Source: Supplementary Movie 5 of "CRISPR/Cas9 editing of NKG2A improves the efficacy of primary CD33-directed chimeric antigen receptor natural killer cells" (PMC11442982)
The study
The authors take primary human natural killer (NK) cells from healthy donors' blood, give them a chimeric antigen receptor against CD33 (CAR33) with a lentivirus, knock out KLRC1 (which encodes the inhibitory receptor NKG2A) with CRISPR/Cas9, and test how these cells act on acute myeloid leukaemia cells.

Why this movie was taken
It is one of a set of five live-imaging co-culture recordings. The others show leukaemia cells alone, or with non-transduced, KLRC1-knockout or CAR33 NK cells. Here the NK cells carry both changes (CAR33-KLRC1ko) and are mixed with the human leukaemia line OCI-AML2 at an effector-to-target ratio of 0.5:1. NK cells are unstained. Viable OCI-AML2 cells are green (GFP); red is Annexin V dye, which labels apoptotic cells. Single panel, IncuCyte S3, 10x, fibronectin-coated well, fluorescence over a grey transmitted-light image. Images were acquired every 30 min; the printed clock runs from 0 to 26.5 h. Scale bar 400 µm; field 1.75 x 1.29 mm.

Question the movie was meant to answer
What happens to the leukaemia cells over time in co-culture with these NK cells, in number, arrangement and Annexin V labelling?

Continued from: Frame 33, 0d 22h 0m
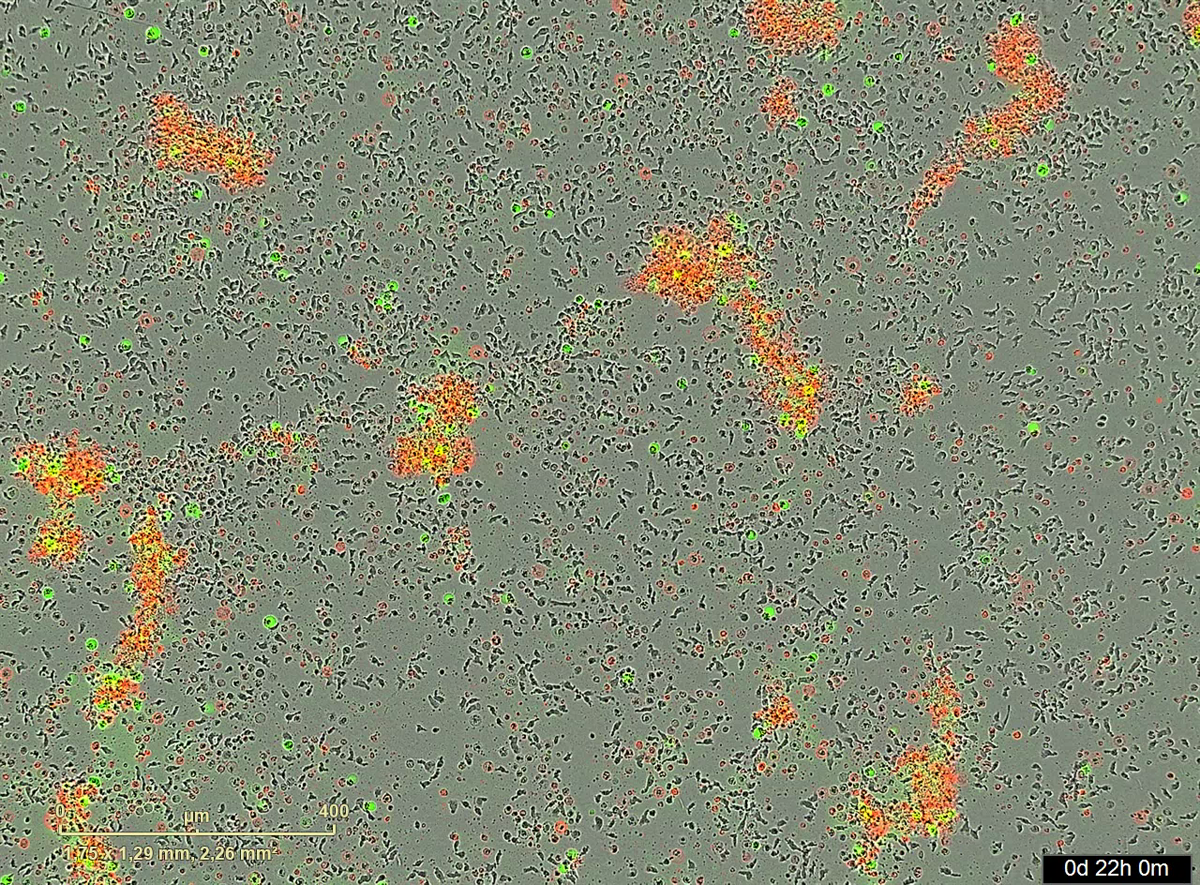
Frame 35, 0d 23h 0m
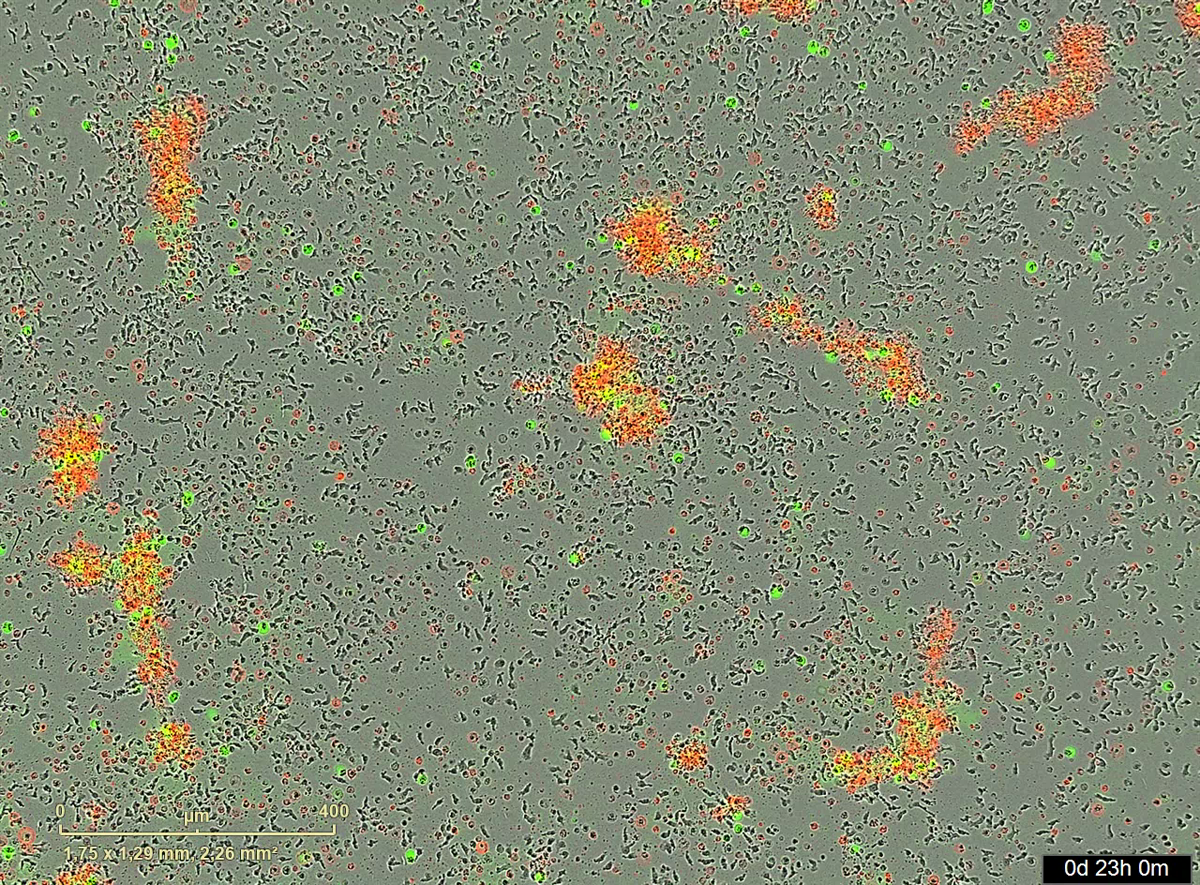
The NK cells and leukaemia cells keep swapping aggregate partners, while death advances slowly at most. The central strand stays attached to its compact head at 22.5 h but has parted from it by 23 h, leaving only a few GFP-positive cells in the gap, so this junction lasted about an hour. At the left edge, the upper pair coalesces and touches the lower strand by 22.5 h. By 23 h the contact has broken, and a smaller cluster, probably part of that pair, now adheres to the strand instead. Uneven flow pulling on weak contacts explains this best; NK traction may add to it.

The two-lobed aggregate travels roughly 270 µm while refolding. GFP-positive cells in its notch now largely overlap Annexin V, suggesting that these targets are dying, although folding could superimpose cells. The upper-right aggregate retains almost no GFP, so its targets are probably nearly spent. Sparse GFP-positive survivors persist among abundant elongated NK cells, without obvious further loss.

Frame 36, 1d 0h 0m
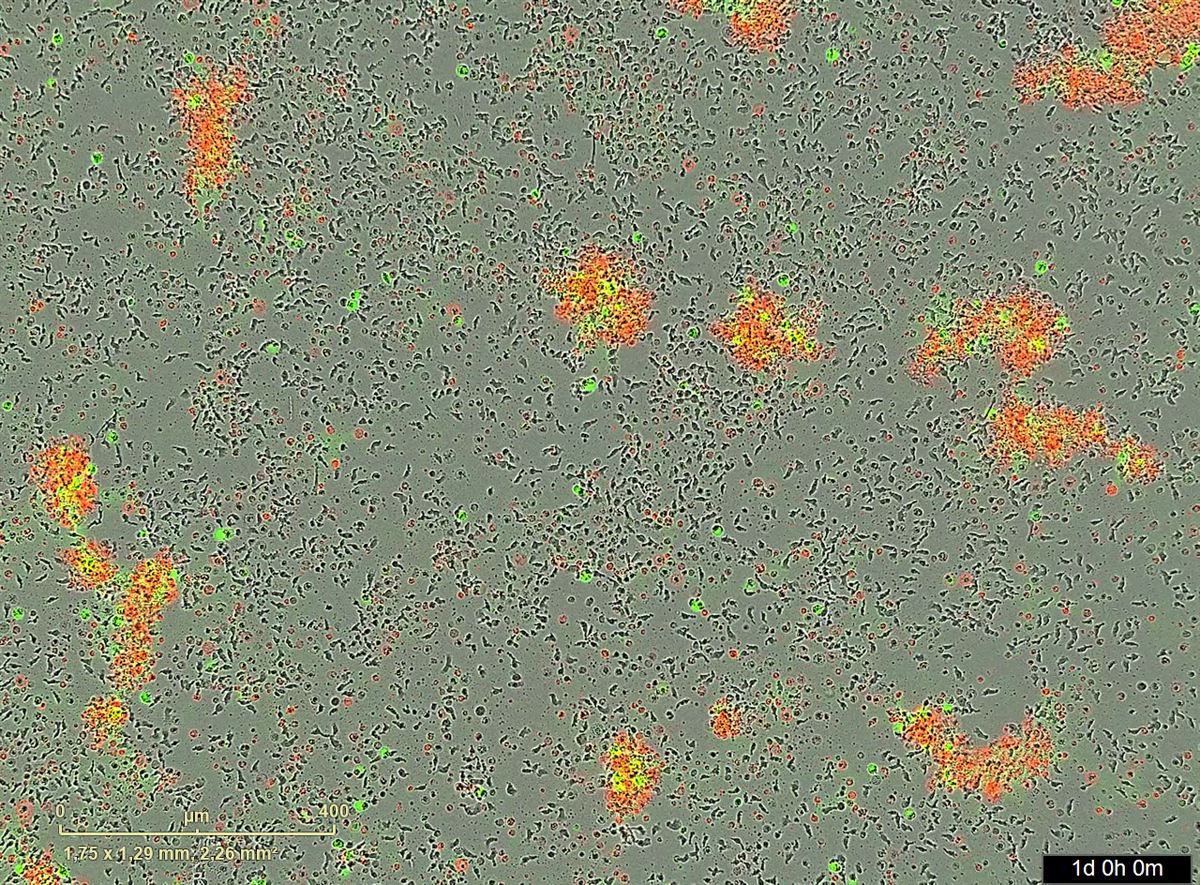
The NK cells and leukaemia cells are still being reshuffled between aggregates, with no clear new wave of death. The compact central head probably travels about 200 µm right and down, while the two-lobed aggregate moves up, so uneven flow still fits better than NK crawling. The strand that parted from the head has probably bent into an arch on the right. The aggregate below it, and the one near the bottom centre, probably drifted in from outside the field.

The upper-right aggregate shortens its tail and now holds GFP-positive cells, perhaps gained from the cluster at the corner. It is therefore less spent than I suggested, because flow can resupply targets.

Annexin V still dominates the aggregates, with GFP-positive patches remaining. Free GFP-positive cells look slightly fewer between the central and right-hand aggregates, but transport may explain that. Abundant elongated, Annexin V-negative NK cells persist, so effector loss probably does not explain the incomplete clearance.

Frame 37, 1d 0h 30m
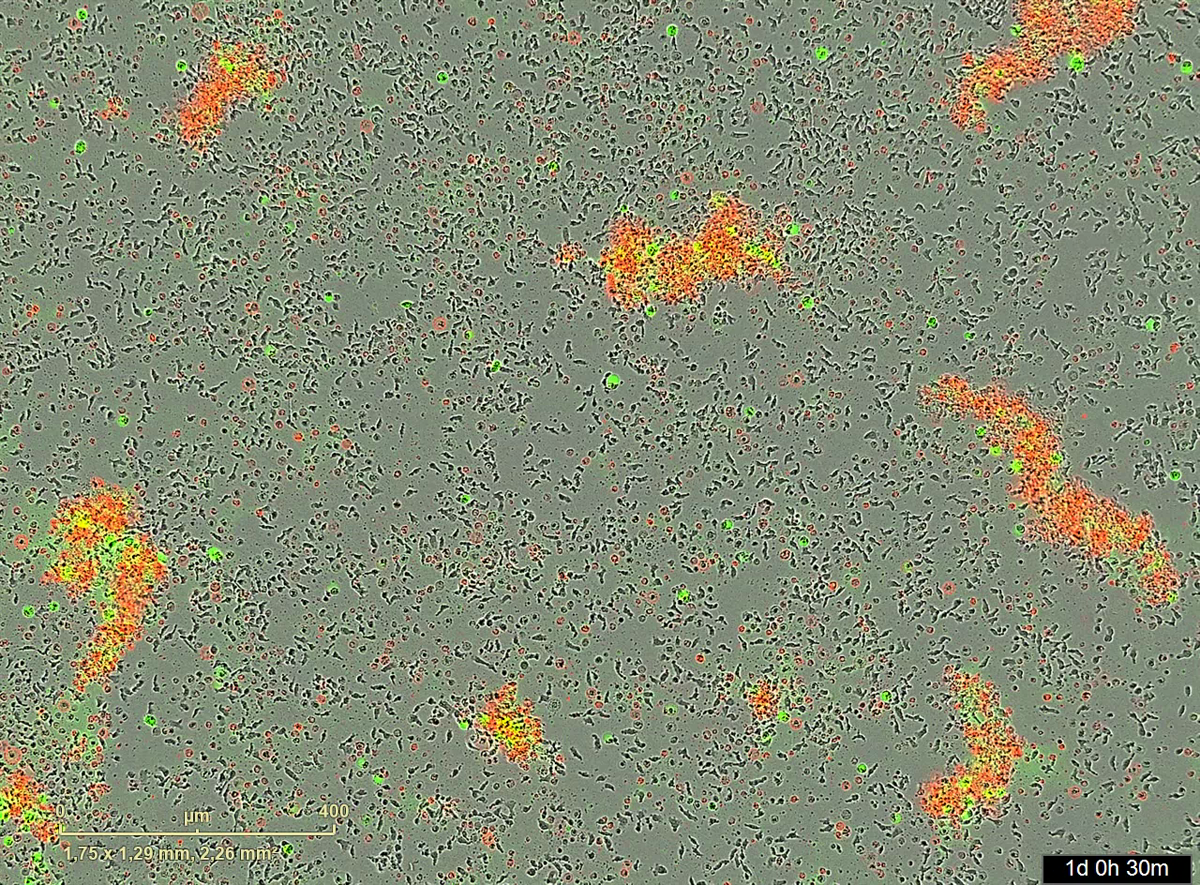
The NK cells and leukaemia cells are joining into fewer, larger aggregates, by contact between existing clusters rather than by gathering fresh single cells. The compact head and the two-lobed aggregate fuse into one broad mass near the centre. The arched strand opens out and joins the aggregate below it as one long strand, and the left-hand cluster and strand fold into a single mass.

Many isolated GFP-positive cells can be matched between the frames after shifts of only about 10 to 40 µm, whereas aggregates move up to roughly 190 µm. The aggregates are therefore probably detached or weakly held and carried by flow over a better-anchored layer of single cells, which adhere where they collide.

Annexin V dominates the fused masses. The long strand shows less GFP overlap than its parts did, perhaps from GFP leakage, though unfolding could also reduce overlap. Scattered GFP-positive survivors persist among abundant elongated NK cells, so clearance has not visibly advanced.

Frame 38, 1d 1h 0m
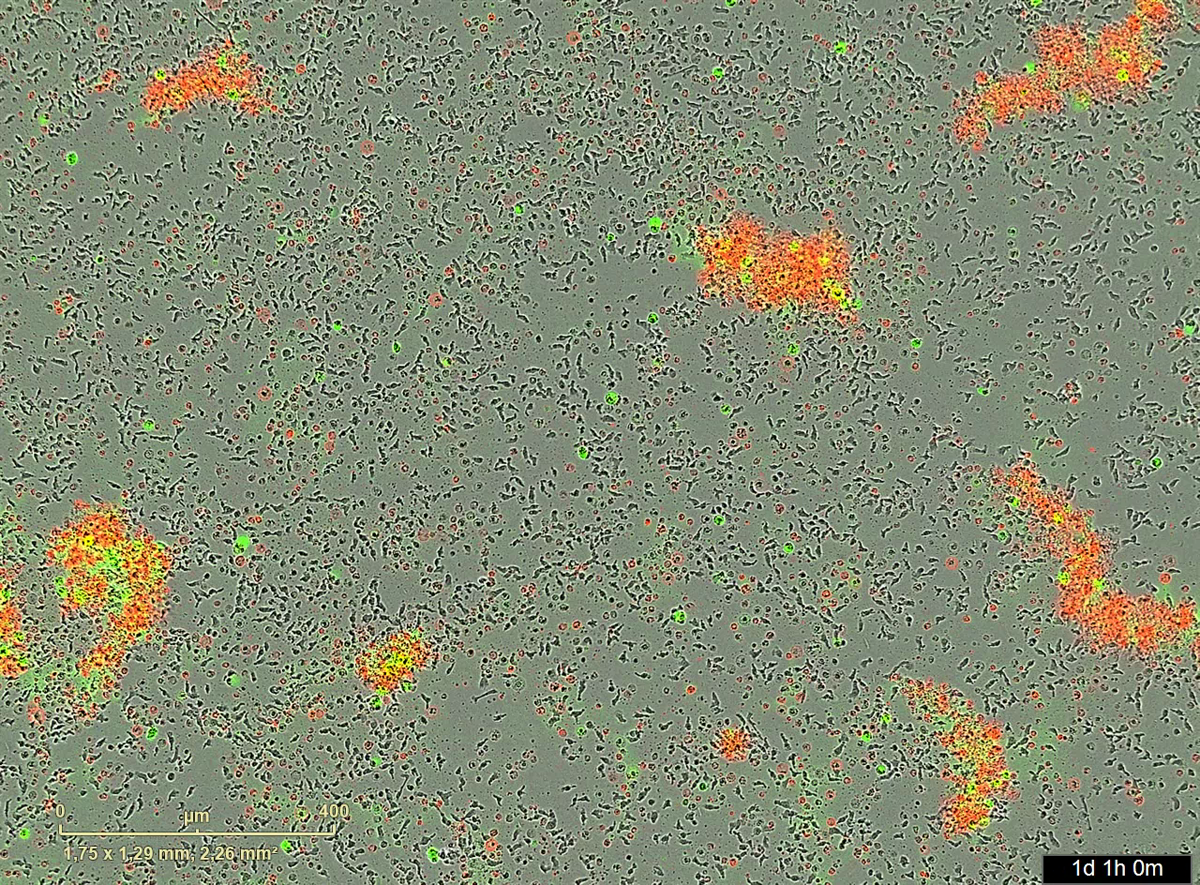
The NK cells and leukaemia cells are again mainly being repacked and transported, with no clear new wave of death. The central mass moves right, the long right-hand strand moves down and right, the bottom-centre cluster moves left and up by about 200 µm, and the corner cluster at lower left probably moves up the edge. Together these trace a loose clockwise circulation, opposite to the sense I described at 20 h, so unsteady flow still fits best.

Adhesion holds the newly fused aggregates through this. The central mass packs into a more compact block, the long strand stays whole as its lower end swings outward, and the left-hand mass curls into a hook around GFP-rich cells, probably keeping those targets within NK reach.

Annexin V dominates, with GFP-positive patches persisting. A small lower cluster no longer has GFP-positive cells beside it, through killing or detachment. Sparse free survivors remain among abundant elongated NK cells, so clearance is still incomplete.

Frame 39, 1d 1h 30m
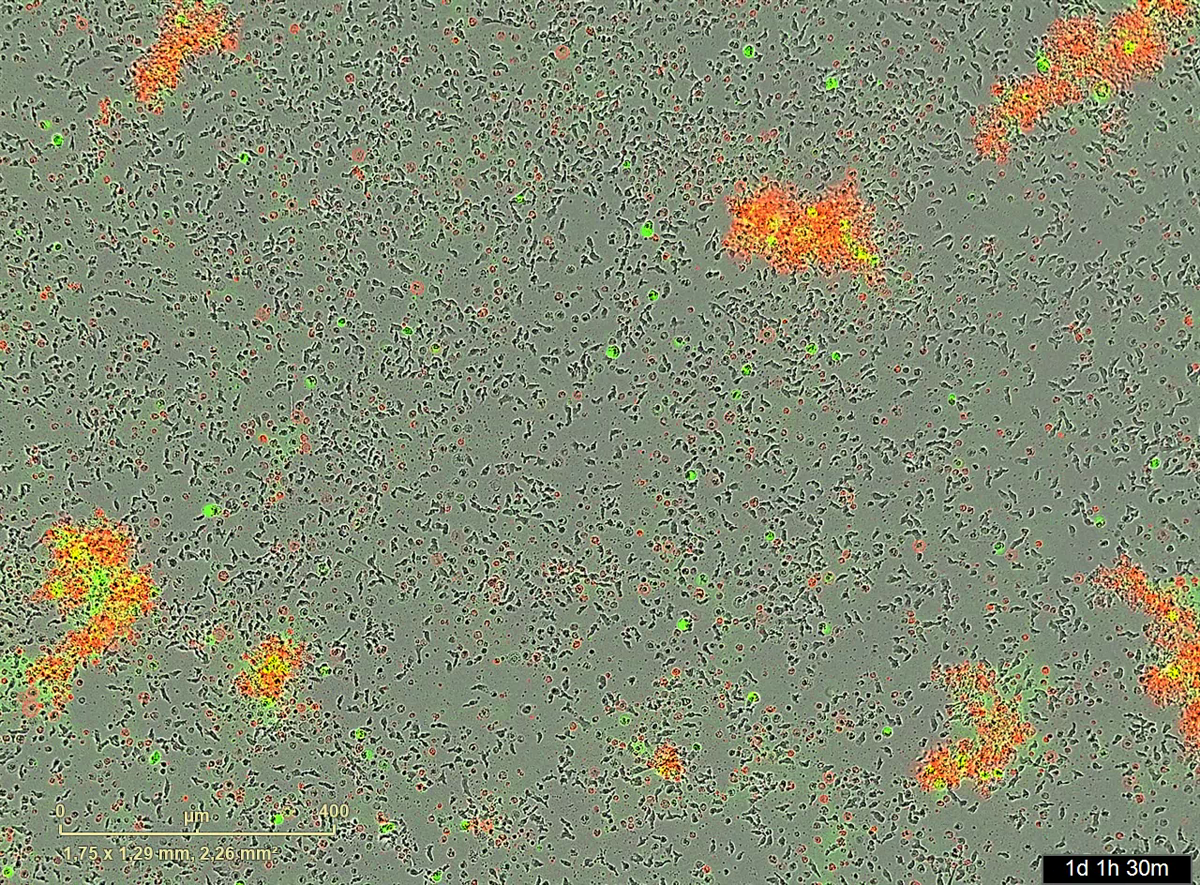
The NK cells and leukaemia cells are still being carried in clusters, without a clear new wave of death. The long right-hand strand moves roughly 200 µm down and right, partly out of the field, so its loss there is not clearance. The bottom-centre cluster moves about 175 µm left and the central mass about 65 µm up and right, so the clockwise flow largely persists, although the left-hand mass does not follow it.

Adhesion holds the central mass together as a unit: its GFP patches keep nearly the same arrangement. Those overlapping Annexin V probably include dying cells whose membranes have not yet leaked much GFP, so loss of GFP can lag phosphatidylserine exposure by at least half an hour. The left-hand hook closes around its GFP-rich core, while the lower-right aggregate folds at its foot.

Sparse free GFP-positive survivors remain among abundant elongated NK cells, so clearance stays incomplete.

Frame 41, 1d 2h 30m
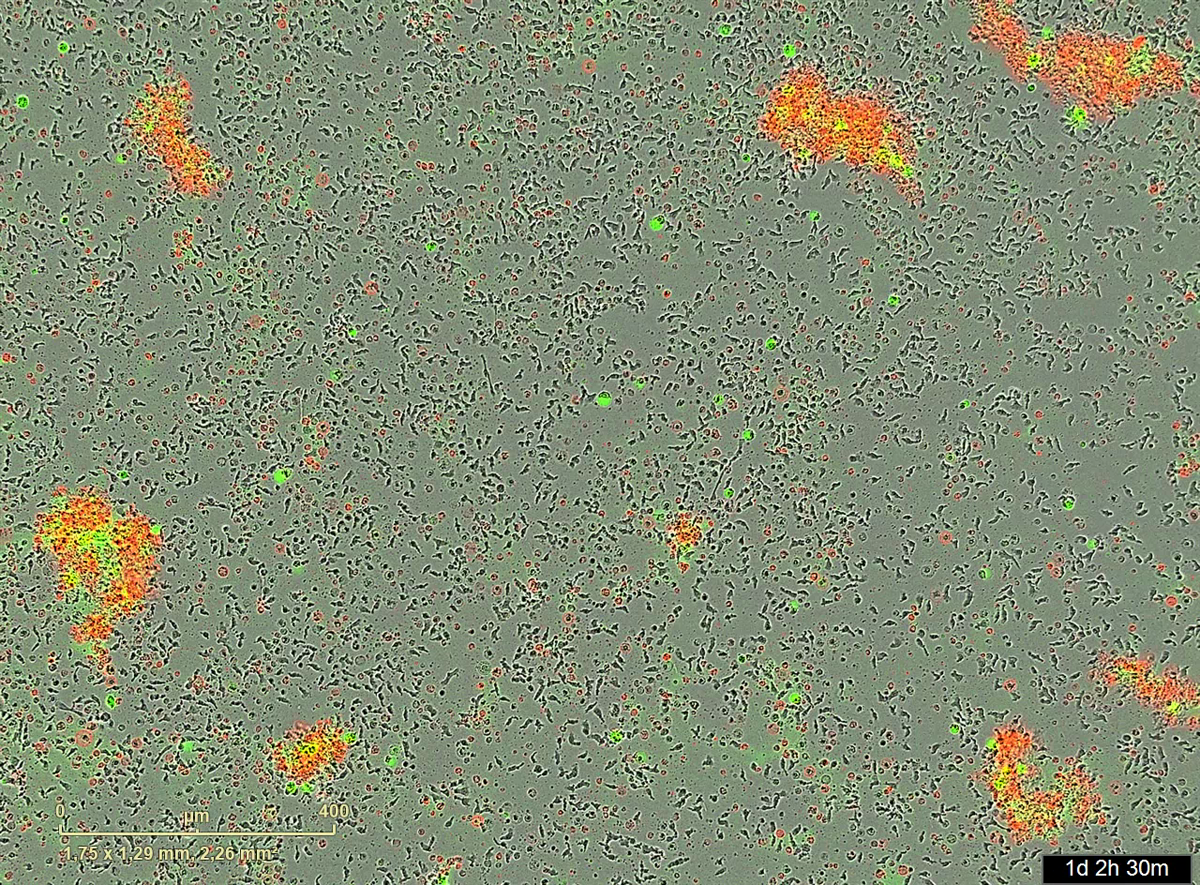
The NK cells end the recording with leukaemia clearance extensive but incomplete, and this last hour brings more transport than new death. Two smaller left-hand aggregates, near the upper and lower corners, move down by roughly 120 to 130 µm, while the large left-hand mass between them drifts up by about 60 µm and the small bottom-centre cluster travels over 300 µm upward; the central mass first turns oblique, then rises about 150 µm in the final half hour. The clockwise flow has therefore not lasted. Adhesion still holds: the left-hand mass draws in its tail around a core that keeps GFP, and the lower-right aggregate bends into a cup without parting. The right-edge strand partly re-enters, confirming that its disappearance was not killing.

Over 26.5 h, abundant, dispersed GFP-positive cells have given way to sparse survivors, about 4 to 6% of the starting count, and a few large, Annexin V-rich aggregates. A faint, patchy GFP haze between cells has also built up since about 19 h, probably protein leaked from dying cells, though display scaling may contribute. Survivors remain despite widespread elongated, probable NK cells, perhaps through missed contacts, low CD33 or NK exhaustion. This movie alone cannot assign the killing to CAR33 or KLRC1 loss.

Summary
NK cells kill by contact, when activating signals outweigh inhibitory ones. Here CAR33 adds activation through CD33, and KLRC1 loss removes restraint by NKG2A. At 0 h, OCI-AML2 cells are abundant, dispersed and mostly GFP-positive, with sparse Annexin V. Annexin V doubles by 1.5 h, and by 2 to 3 h leukaemia cells gather with NK cells into knots where they expose phosphatidylserine, many before losing GFP. GFP-positive number does not fall for about 4 h. It then declines, and from 9 to 22 h the leukaemia loses a nearly constant 16% or so per hour, halving about every 4 h, while aggregates grow by recruitment and fusion. Killing therefore does not clearly slow until few targets are left. From 17.5 h, Annexin V-rich aggregates join, part and refold, probably carried largely by unsteady flow and held by cell-cell adhesion, with NK traction possibly contributing. At 26.5 h, sparse GFP-positive survivors remain among widespread elongated, Annexin V-negative cells, probably NK cells. Perforin and granzymes probably mediate the early killing, but the movie shows no mechanism.

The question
Countable GFP-positive cells fall from about 1,650 at 0 h to 760 at 11 h, 190 at 19 h and 65 at 26.5 h. Their arrangement changes from dispersed cells to knots by 3 h, many mixed clusters by 11 h and a few large aggregates at the end. Annexin V changes from a scattered minority to dominating the aggregates by 19 h, with GFP overlap persisting.

The movie answers clearly for direction, arrangement and approximate number; piling and drift across the field edge prevent an exact kill fraction, and Annexin V-positive, GFP-negative bodies may include NK cells. In the companion wells, GFP-positive cells almost triple alone and still nearly double with non-transduced NK cells, but fall to about 45% with CAR33 NK cells, 14% with KLRC1-knockout NK cells and 4% here. In this set each edit goes with stronger killing and the combination leaves fewest survivors, though the knockout well loses cells earliest. These are single fields with different starting densities, so they rank the edits only loosely.

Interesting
First, GFP-rich groups often form before Annexin V dominates them, as at 7.5 to 9 h and 12 to 13 h. Clustering may concentrate targets for serial killing, but it is not sufficient: non-transduced NK cells form similar knots while the leukaemia outgrows them. I am moderately confident of the order, but not that clustering helps. Blocking LFA-1/ICAM-1 or chemokine receptors tests this, with single-contact killing as a control because LFA-1 also supports synapses.

Second, dying aggregates join and part within about an hour, and move farther than single cells nearby. Dying cells may lose anchorage to fibronectin but keep cell-cell adhesion. Transport by flow is likely, because late aggregates move in different directions while a mark on the well bottom barely moves; the adhesion is a guess. Controlled flow, DNase (for released DNA) and integrin blockade could test it.

Third, isolated GFP-positive cells persist to 26.5 h despite nearby effectors, and many are larger than at 0 h (median diameter about 15 against 12.5 µm). They could be low in CD33, resistant, arrested in the cell cycle or simply missed. Survival is clear, its cause unknown. Sorting survivors for CD33, HLA-E and DNA content, then rechallenging them with fresh NK cells, would help separate these.

